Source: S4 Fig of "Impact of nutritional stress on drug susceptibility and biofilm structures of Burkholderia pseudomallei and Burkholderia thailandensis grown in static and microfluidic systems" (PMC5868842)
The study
The authors grow biofilms of two related bacteria in full-strength or 10-fold diluted medium (modified Vogel and Bonner's medium, MVBM), with or without antibiotics used against melioidosis, and examine drug susceptibility and biofilm structure.

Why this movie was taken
It is the nutrient-limited, drug-treated member of a set of four (full or diluted medium, with or without ceftazidime). B. thailandensis E264 attached in a microfluidic channel for 2 h without flow, then received fresh medium for 6 h. From 8 h, 0.1×MVBM containing ceftazidime at 16×MIC flowed through for 16 h (0.5 dyn/cm², 37 °C). Single panel, automated bright-field at 200×, no stain or fluorescent marker. One image every 10 min; the printed clock (hours:minutes) runs from 08:00 to 24:00. No scale bar is visible in the frames shown.

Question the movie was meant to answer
Does the appearance of the bacteria or their coverage of the surface change during ceftazidime exposure in diluted medium, and if so, when and how?

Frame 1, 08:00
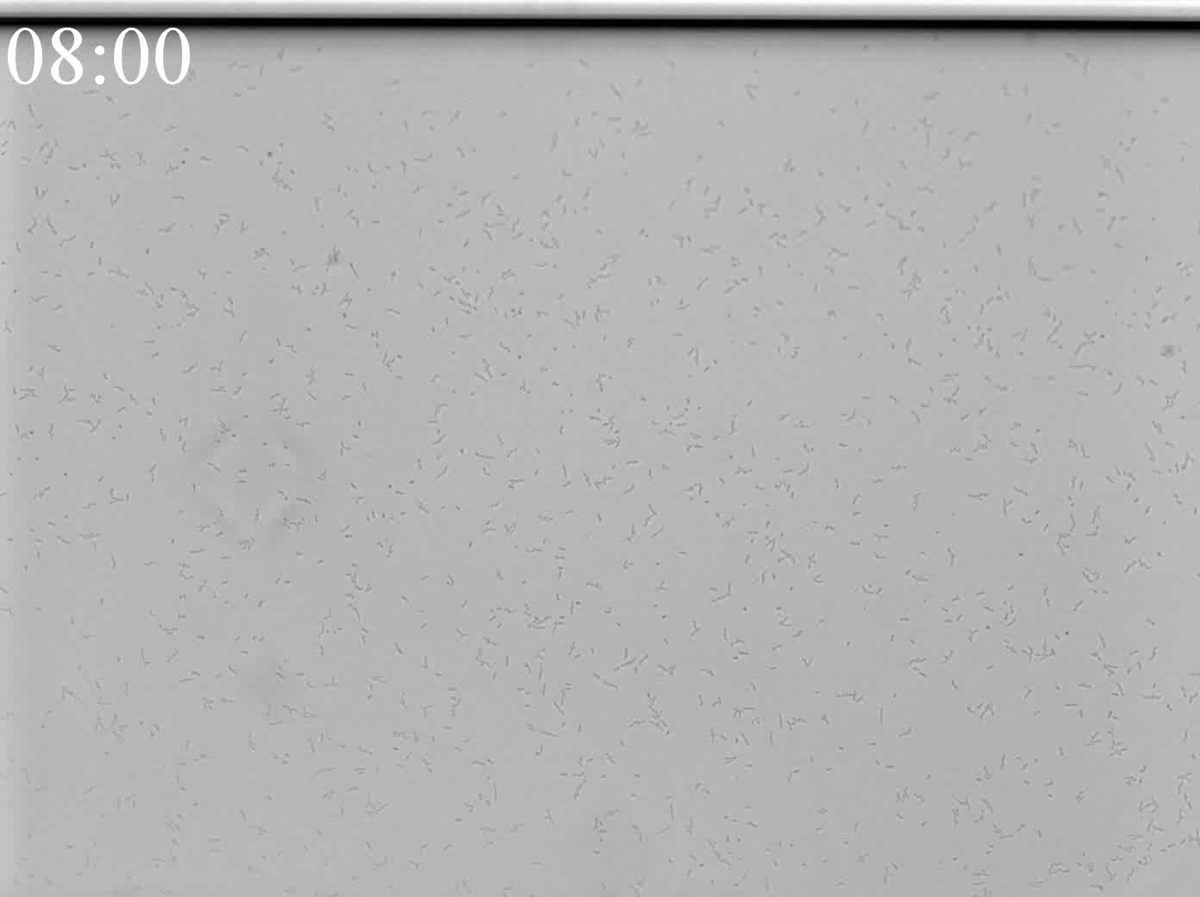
*Burkholderia thailandensis* is a Gram-negative rod that settles on a surface, grows and divides there, and can build a matrix-bound biofilm. Here the cells sit on the floor of a flow channel, beside its side wall, in medium that supplies nutrients and carries off loosely held cells. To grow, each rod must keep inserting peptidoglycan into its wall and, at division, build a septum. Ceftazidime acylates the penicillin-binding proteins that crosslink this wall; in *B. pseudomallei* the main target is the septal enzyme PBP3. Blocked septation in a still-growing cell would give filaments, and wider wall failure would give bulging or lysis. Both depend on growth, so the tenfold-diluted medium may slow the damage by slowing the cells. That is what the switch starting now tests.

The population is at an early, pre-biofilm stage: mostly short, separate rods are scattered thinly across the surface, with much of it still bare. Many lie in pairs, bent or V-shaped doublets and small clusters, probably sisters from divisions during the 6 h of fresh medium, though some may have landed together. I see no obvious long filaments, swollen cells or thick microcolonies. Unstained contrast shows cell shape and coverage, but not viability or matrix.

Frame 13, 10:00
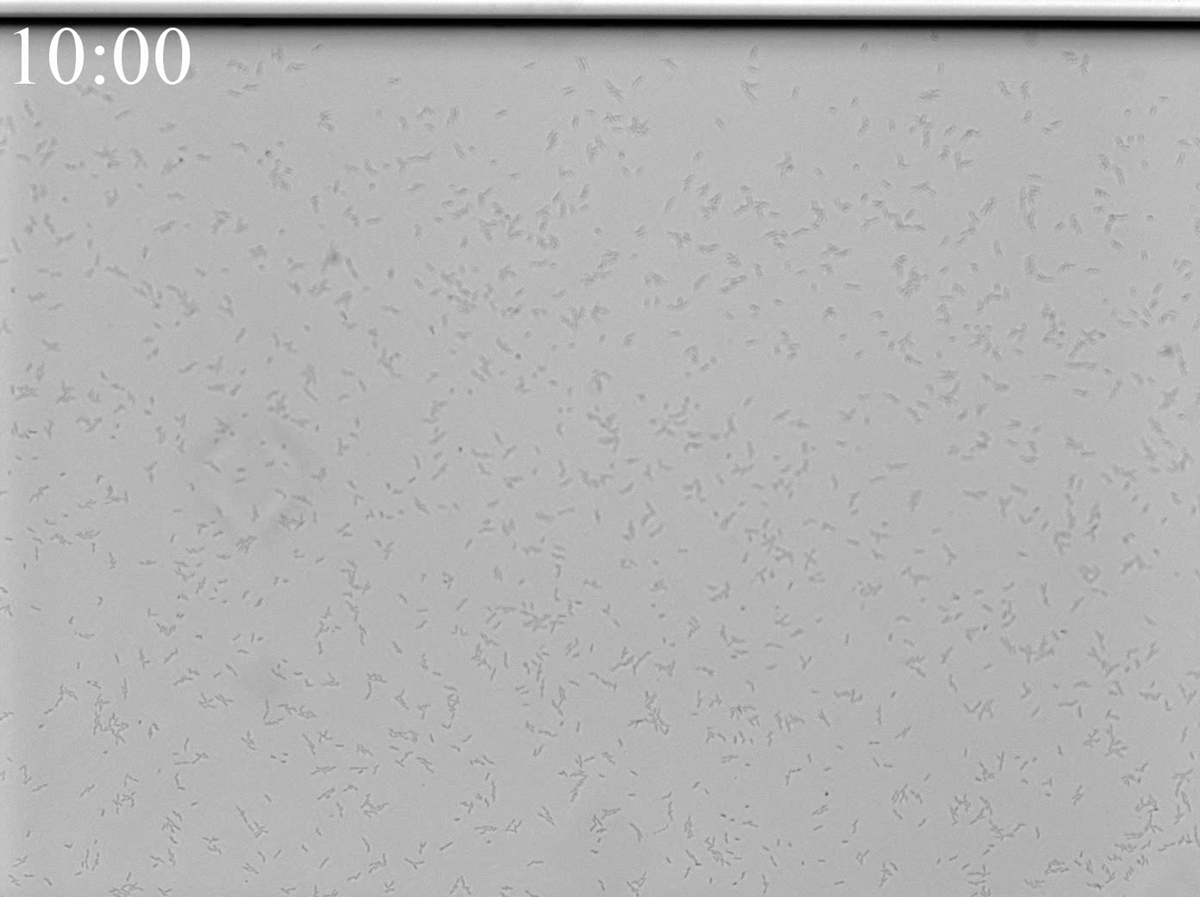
The attached cells keep adding mass during the first two hours of ceftazidime, and some still separate into daughters. Most pairs and clusters hold their positions while rods lengthen and clusters fill, so cell-covered area rises by at least a third, with only about a tenth more rods that can be told apart. Well away from the side wall, one long rod has resolved by 08:40 into two rods lying at an angle. An isolated doublet abruptly loses about half its length near 09:20, probably because one daughter came free and was carried off. Nearer the side wall the rods look broad and double-edged, which is mainly a focus shift and not evidence of swelling.

Lengthening would fit a drug that blocks the septal enzyme PBP3 while the side-wall synthesis machinery keeps working, but separation this early means either that septa already under way are being completed or that the drug has not yet taken full effect. Ordinary growth explains most of the interval equally well. I see no long filaments, bulges or widespread disappearance of cells, so wall damage has not become lysis or large-scale detachment.

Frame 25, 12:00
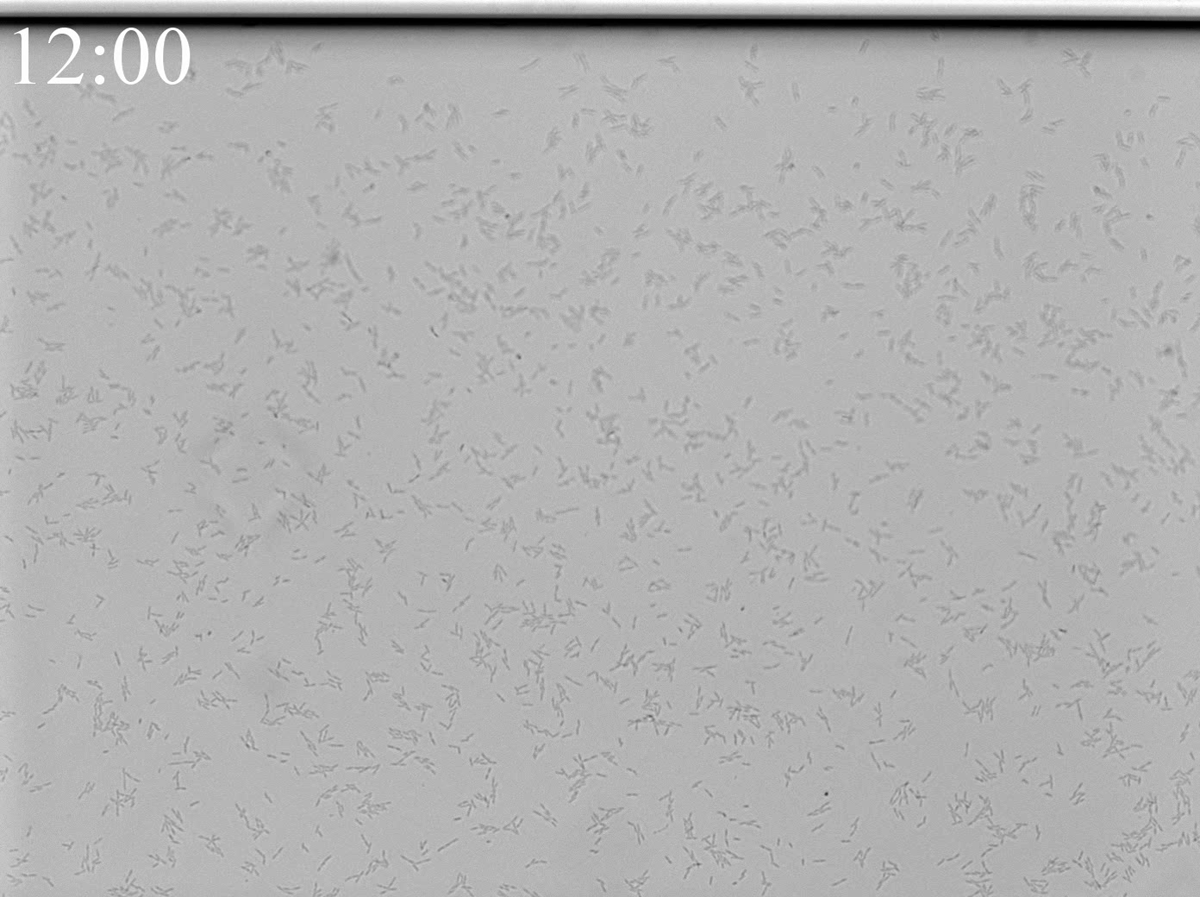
The attached population keeps both growing and multiplying four hours into ceftazidime, without a visible burst of killing. Cell-covered area rises by about 30% since 10:00, and the number of rods that can be told apart by over 20%, though part of that gain may be sisters splaying far enough to be resolved. Clusters fill in around cells that have barely moved, so bare surface shrinks mainly by growth and division in place.

Some isolated rods behave differently. One far from the side wall lengthens by about half in these two hours and stays a single cell, as expected if septation is slowed while side-wall synthesis continues. The cells are still modest rods, so the block is probably partial or recent in much of the population. The absence of lysis need not mean that the cells are growing too slowly to be hurt: *B. pseudomallei* strains in rich broth can stay filamentous for hours in ceftazidime above their MIC [PMC7364477], as selective PBP3 inhibition predicts. Slow drug entry or breakdown by β-lactamase also remains possible. A few dark, compact spots appear among the rods, some only briefly; they could be tilted cells, passing material or isolated damaged cells.

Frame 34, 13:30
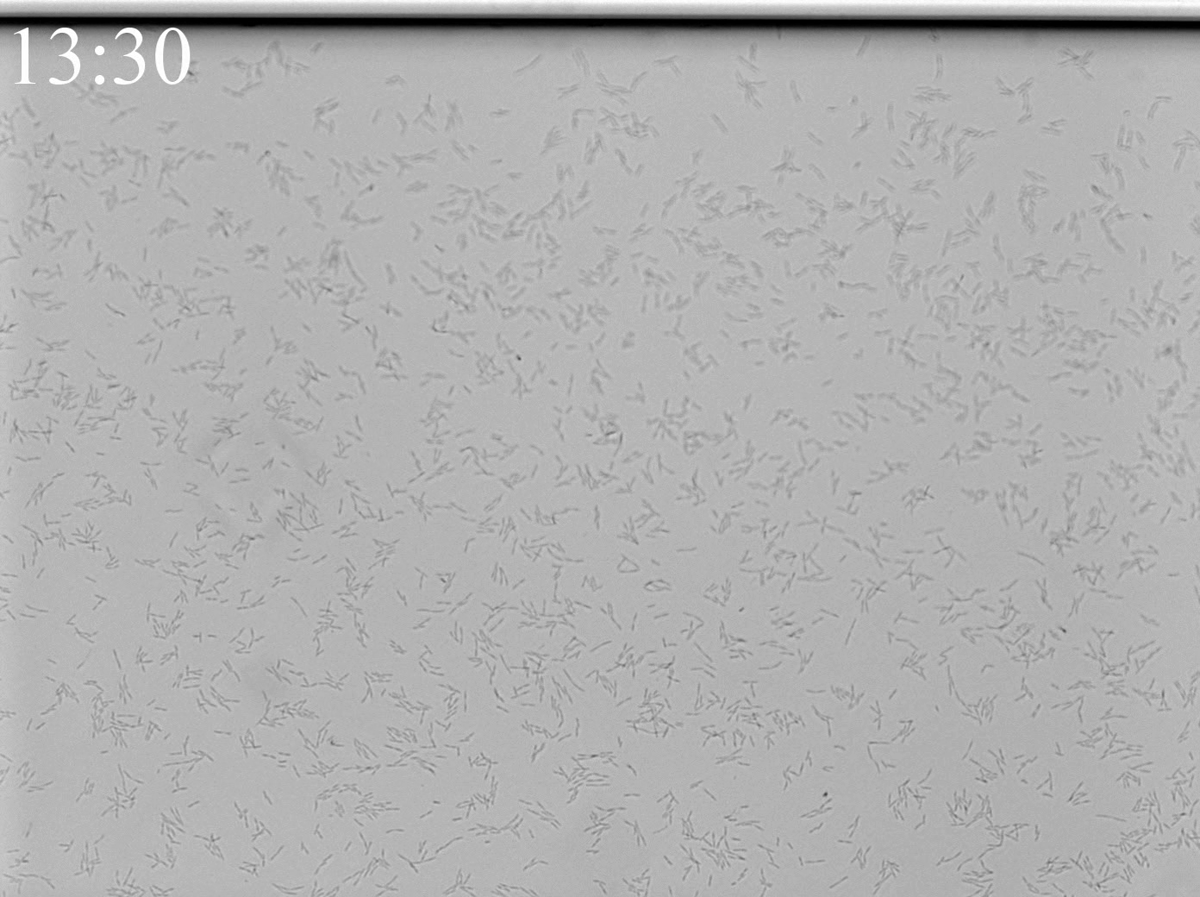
The attached population now shows two behaviours together: some isolated rods elongate without visibly dividing, while the number of separate rods still rises. Two lone rods in the sharper-focused region, well away from the side wall, lengthen by nearly half since 12:00 and still look like single cells. This supports blocked or delayed septation with side-wall synthesis continuing, although a thin septum would not be resolved here. Across the field, however, resolvable rods increase by over a quarter, about as fast as coverage, which grows by roughly a fifth. Division therefore probably continues in much of the population. Some of the increase comes from sisters splaying apart, and some from loose rods settling onto bare surface.

Within clusters, longer rods now cross and splay into star-like or fan-like groups while the groups stay anchored. Growing cells probably push against neighbours and pivot about their attachment points, and some may tilt or ride over others, which would explain the short dark segments at crossings.

I see no widespread bulging, lysis or detachment. The wall is therefore still holding in most cells, but whether these cells could recover and divide cannot be read from shape.

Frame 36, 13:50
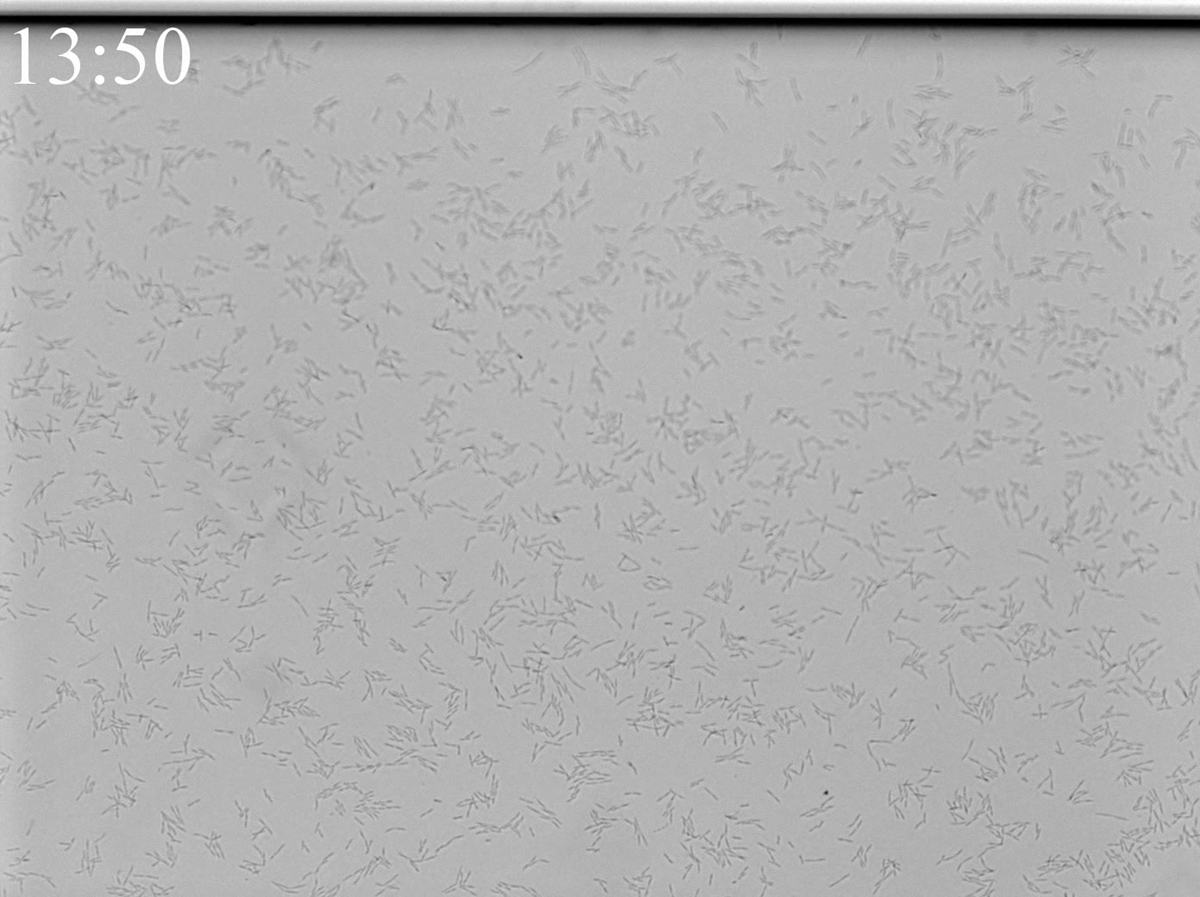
The population keeps growing at its earlier pace through these twenty minutes: cell-covered area edges up by about 5%, in line with the slow trend of the preceding hours, and nearly every rod and cluster keeps its place. Nearly six hours of drug has set off neither growth arrest nor a sudden wave of lysis or detachment.

New cells are also reaching the surface. Several short, dark, sharply outlined rods lie on previously bare patches at 13:50, so some of the gain in number comes from loose cells landing. They were probably shed upstream or from nearby clusters, and their shortness suggests they have elongated little.

Other movement is local. In one star-like cluster midway across the channel floor, a dark rod changes angle while its neighbours stay put. It is probably held at one end or resting on other cells, free to swing in the flow or be pushed by growing neighbours. This supports the earlier idea that some dark segments are tilted or overlying rods, and gives no sign that they are dying cells.

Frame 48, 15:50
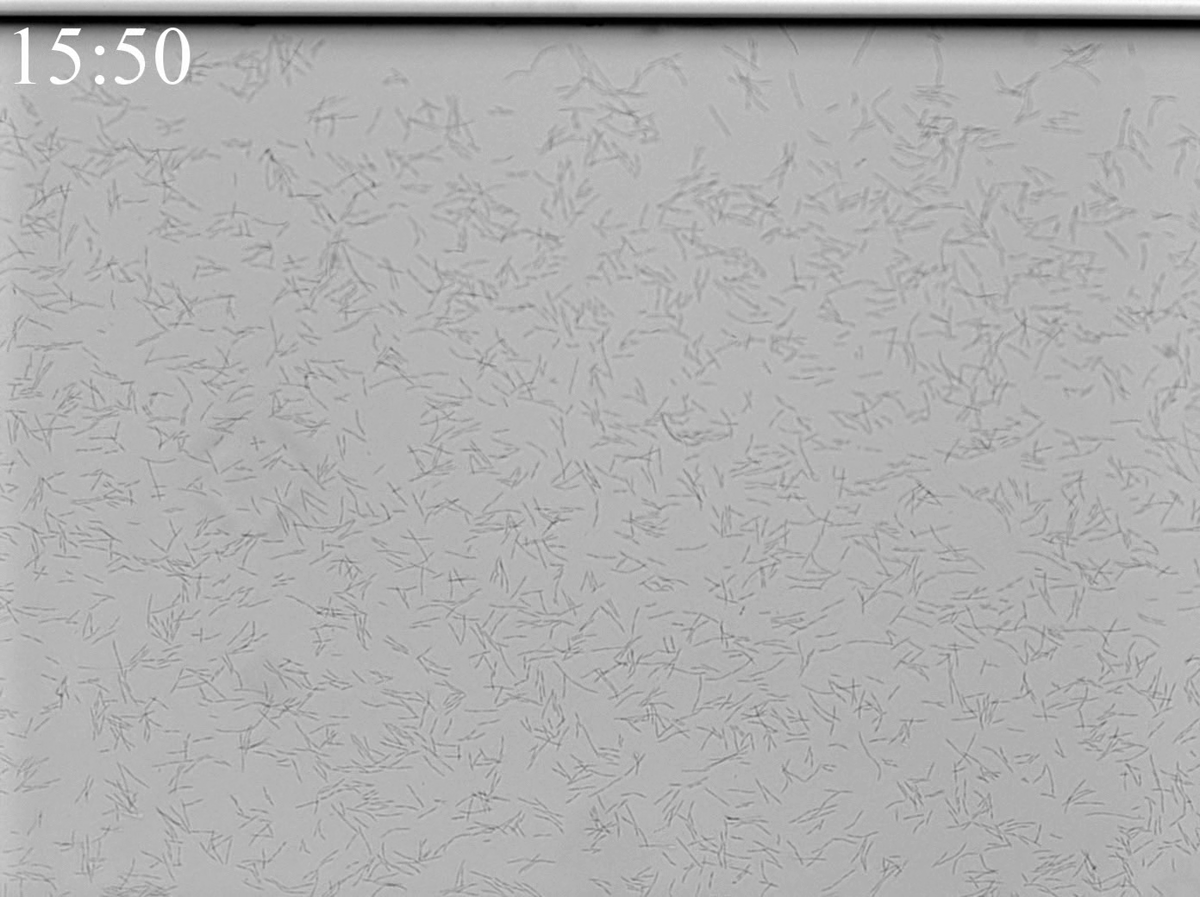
The attached cells are now becoming filaments: nearly eight hours into ceftazidime, growth continues while separation into daughters falls behind. Over these two hours total visible cell length rises by about 40%, but the number of distinguishable rods by only about a fifth. Many rods lengthen clearly and gradually, and some near the side wall are long and gently curved. One isolated rod far from the wall has grown about 3.5-fold since 10:00 without dividing. This is the strongest sign so far of blocked septation, probably through PBP3, with side-wall synthesis still running, although some of the longest shapes could be chains of unseparated or overlapping cells.

Lengthening also reorganises the population. Compact stars and fans open into a loose mesh as cells reach across gaps and cross neighbours, and the cells turn increasingly parallel to the channel. Flow is probably rotating longer cells held at one end. Some clusters no longer keep their earlier outlines, and short rods both land on and leave bare patches, so loose cells exchange with the surface. Coverage still rises, with no widespread bulging or lysis, so ceftazidime has not cleared the surface.

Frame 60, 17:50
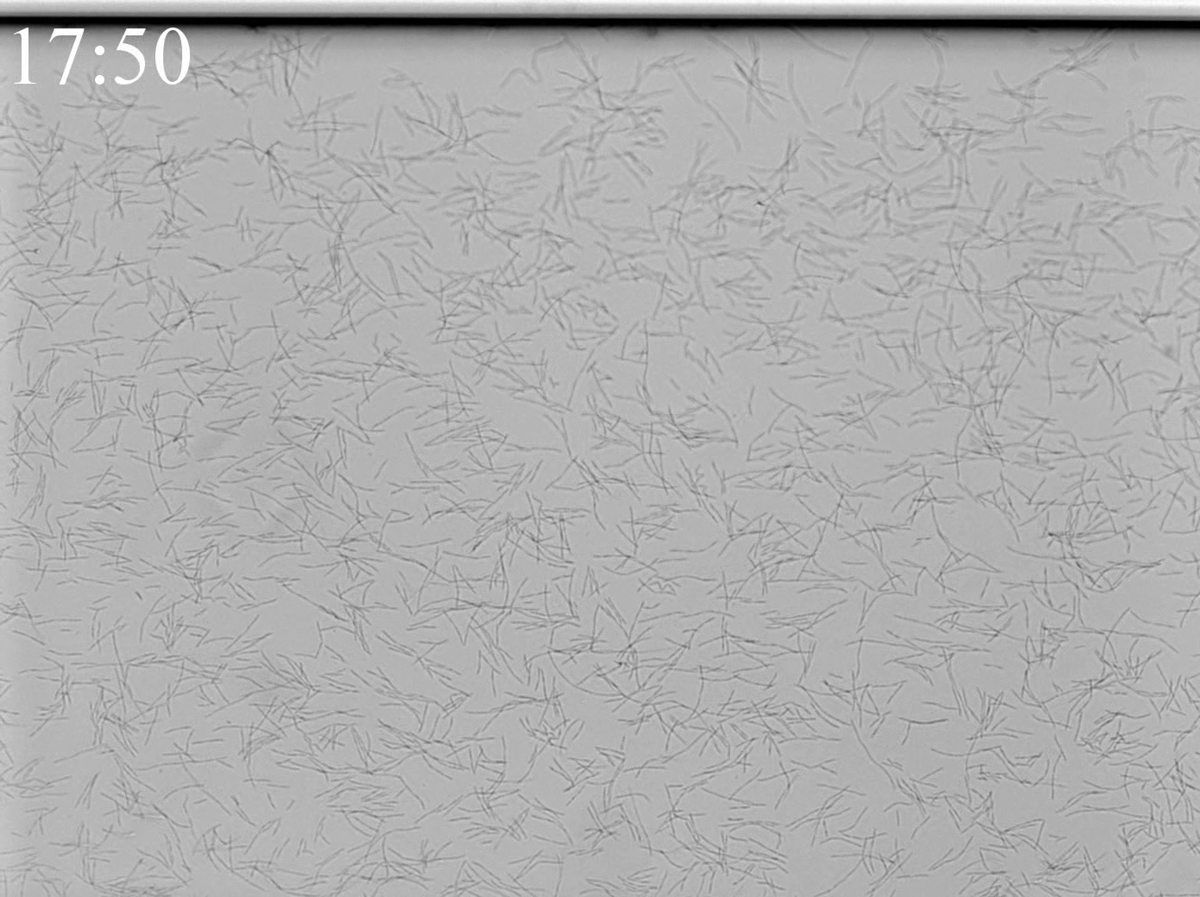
The attached cells keep filamenting nearly ten hours into ceftazidime: total visible length rises by about 30% since 15:50, while the number of distinguishable cells barely changes. Well-isolated cells, near the side wall and far from it, become markedly longer while staying single, so crowding or chance overlap cannot explain the long shapes. One lengthens about 1.5-fold in these two hours. Lengthening without obvious widening fits side-wall synthesis outlasting septation, as expected if PBP3 is the main enzyme blocked. Nutrient stress alone is an unlikely cause, because in the companion untreated movie in the same medium the rods stay short and multiply throughout.

Filaments now bridge former gaps, most still lying roughly along the channel, and some bend, probably where growth is resisted by neighbours or attachment points. Coverage therefore rises through longer bodies more than through new colonies. Some short rods persist. At least one is a newcomer that settled in a bare gap by 15:50 and is gone by 17:50, so short cells are not necessarily slow growers. Isolated dark spots remain few, and I see no widespread bulging, lysis or detachment.

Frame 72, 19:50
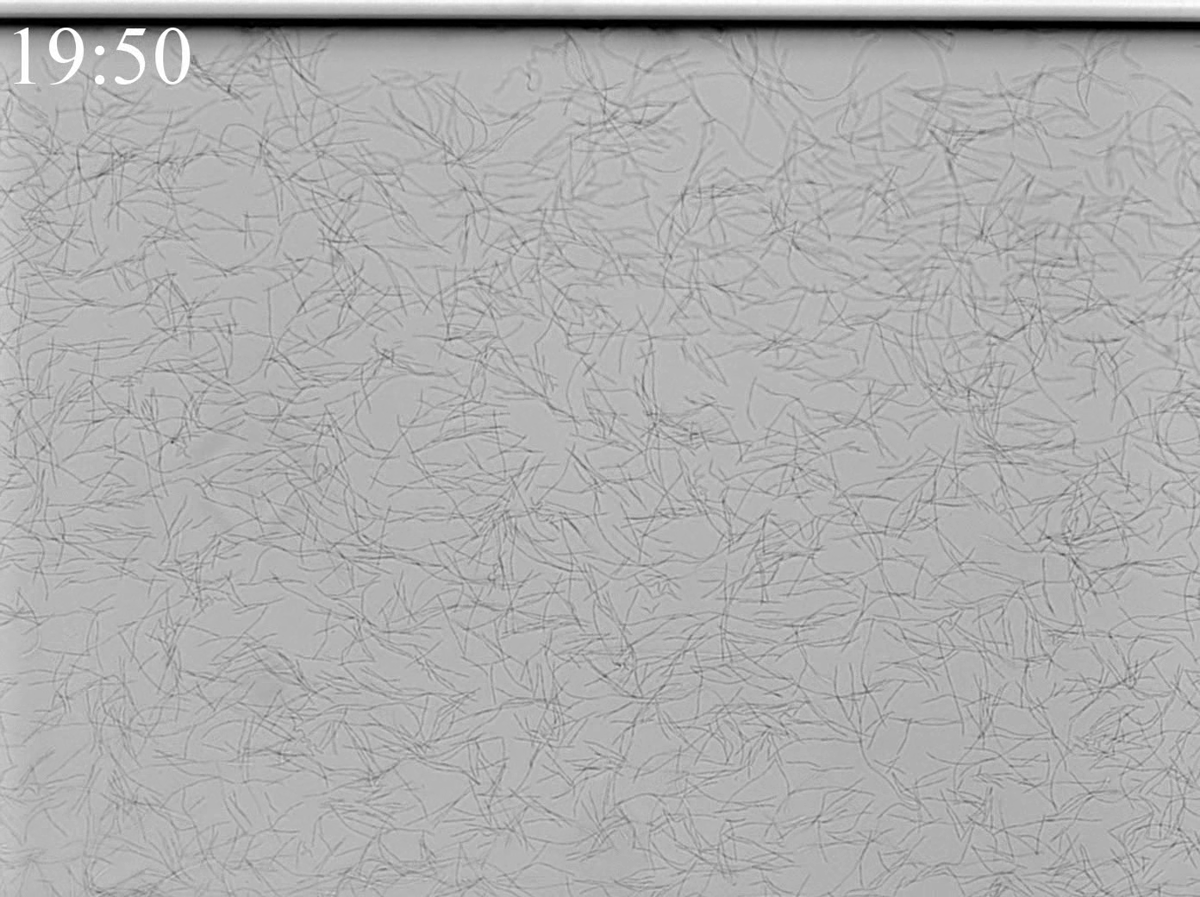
Nearly twelve hours into ceftazidime, the cells are still making wall and membrane, and filamentation dominates the population. Filaments lengthen steadily, with no pause or burst. Coverage gains about as much as in earlier two-hour intervals, although crossings now hide part of the added length. One isolated filament grows by nearly 30% between 17:50 and 18:50; since 12:00 it has doubled about every three hours. Growth in proportion to length is expected if side-wall synthesis is spread along each body, because a longer filament has more sites at which to grow.

Many formerly straight cells now bow into arcs. That same filament stays fairly open until one end meets a cluster, then curves steadily between its two ends. This fits buckling: a longer rod bends more easily, so growth against neighbours or attachment points, perhaps helped by flow, probably curves it. Neighbouring filaments cross and join the clusters into a nearly continuous mesh, though bare gaps remain.

I see no widespread bulging, lysis or detachment. Rising coverage here reports biomass, not successful division or viability.

